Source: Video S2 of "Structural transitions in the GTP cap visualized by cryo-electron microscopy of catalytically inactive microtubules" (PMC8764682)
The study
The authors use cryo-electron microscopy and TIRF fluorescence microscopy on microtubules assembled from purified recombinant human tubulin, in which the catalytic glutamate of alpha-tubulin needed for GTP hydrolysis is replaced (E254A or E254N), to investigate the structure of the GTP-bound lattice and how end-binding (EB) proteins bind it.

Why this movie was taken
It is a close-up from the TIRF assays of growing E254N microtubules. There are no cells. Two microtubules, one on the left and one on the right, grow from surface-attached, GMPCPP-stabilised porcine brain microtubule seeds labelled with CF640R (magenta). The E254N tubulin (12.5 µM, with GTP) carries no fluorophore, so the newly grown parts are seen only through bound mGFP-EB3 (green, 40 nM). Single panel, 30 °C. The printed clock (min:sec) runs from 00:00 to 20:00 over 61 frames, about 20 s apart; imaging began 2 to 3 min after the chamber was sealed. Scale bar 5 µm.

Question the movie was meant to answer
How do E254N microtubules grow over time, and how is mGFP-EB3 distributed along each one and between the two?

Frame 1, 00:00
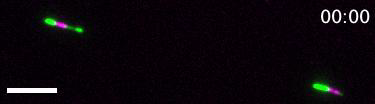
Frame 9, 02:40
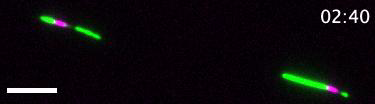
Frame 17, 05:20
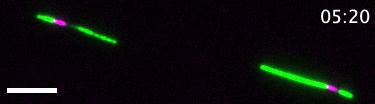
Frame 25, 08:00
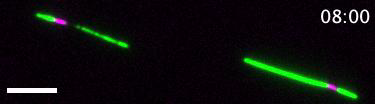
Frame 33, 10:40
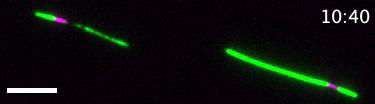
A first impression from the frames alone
Strong EB3 binding spreads backward into dark lattice until it meets the seed. Lattice that stayed dark for minutes after assembly fills with mGFP-EB3. From about 04:00 to 06:00 the seed-side edge of the coat moves roughly 0.4-0.5 µm toward the seed and then stays there, while the tip also advances. The advance is directional, from newer lattice toward the seed. It is slow compared with normal EB exchange, so simple binding kinetics do not explain it. Hydrolysis should be blocked, so a nucleotide change is not the obvious trigger. A cooperative change in lattice conformation (twist or spacing), nucleated in newer lattice and perhaps driven by EB3, is my inference. Protofilament number should not change in place.

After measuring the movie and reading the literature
Dim lattice beside a seed gains strong EB3
On the slow-growing side of one mutant microtubule, about half a micron of weakly labelled lattice beside the seed gained strong EB3 binding within about two minutes, but whether this travelled as a front or filled in place cannot be resolved.

The test that mattered most did not support the first reader's wording. If strong EB3 binding crept backward along the lattice, a moving edge should describe frames 13-19 better than a gap that fills uniformly. It does not: uniform filling fits slightly better (rms 43.3 against 45.7, with two more parameters). The gap is only about 0.4 µm long, close to optical resolution, and green is clipped. The half-rise times run tip-to-seed from 340 to 337 px but are simultaneous over the last 0.2 µm. The same measurement resolves the 4.5 µm front in S3 bottom clearly, so a long front would have been caught.

What is seen is simpler. On the slow side of the right microtubule, lattice between seed and coat was dimly labelled in frames 3-8, darkened by frames 10-12, and was bright by frame 19. It was not dark throughout, so lattice was present and visible beforehand. The coat brightened in one step between frames 12 and 13, and that brightening alone can explain the first edge jump. The later 4.1 px shift is larger than brightening should give. Reference edges on the plus side and seed did not move.

The likeliest cause is a switch of existing E254N lattice from weak to strong EB3 binding, about 70%, whether by a front or as one short unit. Settling toward the glass is the main rival. No structural change, driver or height was measured, and polarity is inferred from growth speed.

It is not a general rule. One of five slow-side gaps filled. In S1 (20 nM), y188 and y412 narrowed without closing and y476 widened; in S3 bottom (40 nM) the gap stayed open. Some coats drew away from their seeds. The plus-side gap of the left microtubule in this movie also stayed dark.

The source paper, PMC8764682, already reports this behaviour: boundaries that stay or move either way, a slow and remarkably cooperative transformation, favoured by EB3, shown in Fig. 2D and Movie S3. Figs 4 and 6 link EB3 binding to compaction and twist. Fig. 2F counts only plus-side lattice, and Fig. 2A seems to show these microtubules at 0, 10 and 20 min only, so the event falls between panels. The S2 legend names the left microtubule as the stronger binder, but the right is brighter.

What is left as new is one short slow-side example of a published behaviour, with its direction of spread unresolved.

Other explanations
1. Same weak-to-strong switch, but the short gap switched nearly as one unit, with no travelling boundary. For: slightly better fit, simultaneous rise at 336-338 px. Against: 339-340 px rose earlier, though blur from the coat could cause this. About as likely as a front; both fall within the 70%.
2. Lattice settling toward the glass. For: gap darkened in frames 10-12 before filling; slow end is free to pivot; uniform brightening fits. Against: gap was dimly visible in frames 3-8; plus side unchanged. Height was not measured. About 15%.
3. Brightening plus display clipping alone. For: explains the frame 12-13 jump; level-60 coat width still grows afterwards. Against: 4.1 px later shift is more than the 2-3 px the model gives for a full rise from 260 to 1000-2000 units. About 8%.
4. An overlying second filament, or tubulin exchange/repair. None seen; untestable without label-free imaging. About 6%.
5. Channel drift: rejected by fixed reference edges. About 1%.

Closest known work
Nearest: PMC8764682 (opened; source). Same tubulin, EB3 concentration, weak-to-strong conversion and interpretation; its example is on the plus side and over microns. What is left as new: one short slow-side instance. 
PMC11893814 (opened at passages): restates segmented EB binding on E254N; no slow-side boundary in the passages returned. 
PMC7018511 (opened at passages): E254A binds EB3 along its whole lattice. 
PMC12186500 (opened at passages): review; EB compacts E254N, kinesin expansion may be cooperative, cooperativity of lattice change left as an open question. 
PMC10022682 (not opened; search abstract only): kinesin-induced changes that appear to propagate.

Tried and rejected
Moving front against uniform fill: uniform fill fits slightly better, so my earlier 5 nm/s front speed is withdrawn as a measured speed. 2D clipped-line length fit: width parameter hit its bound from frame 13 to 41, not relied on. Channel drift: rejected. Seed invasion: not supported. 
Other slow-side gaps, with results against a general rule: y476 widened from about 6.5 to 11 px by frame 41; y412 narrowed only from about 12 to 10.5 px; y188 narrowed from about 8 to 5.5 px by frame 51 without closing, while its seed drifted; S3 bottom stayed open, about 4 px at frame 13 and 6-8 px at the end by rough thresholds. Several coats that began touching the seed (y519, y140, y673) later drew away or dimmed beside it. y208 x788 is confounded by a second bright microtubule. The left microtubule in S2 has no slow-side gap, so it cannot test this. 
Still missing and not possible here: unclipped data, label-free imaging, height, faster sampling, several junctions at 40 nM.

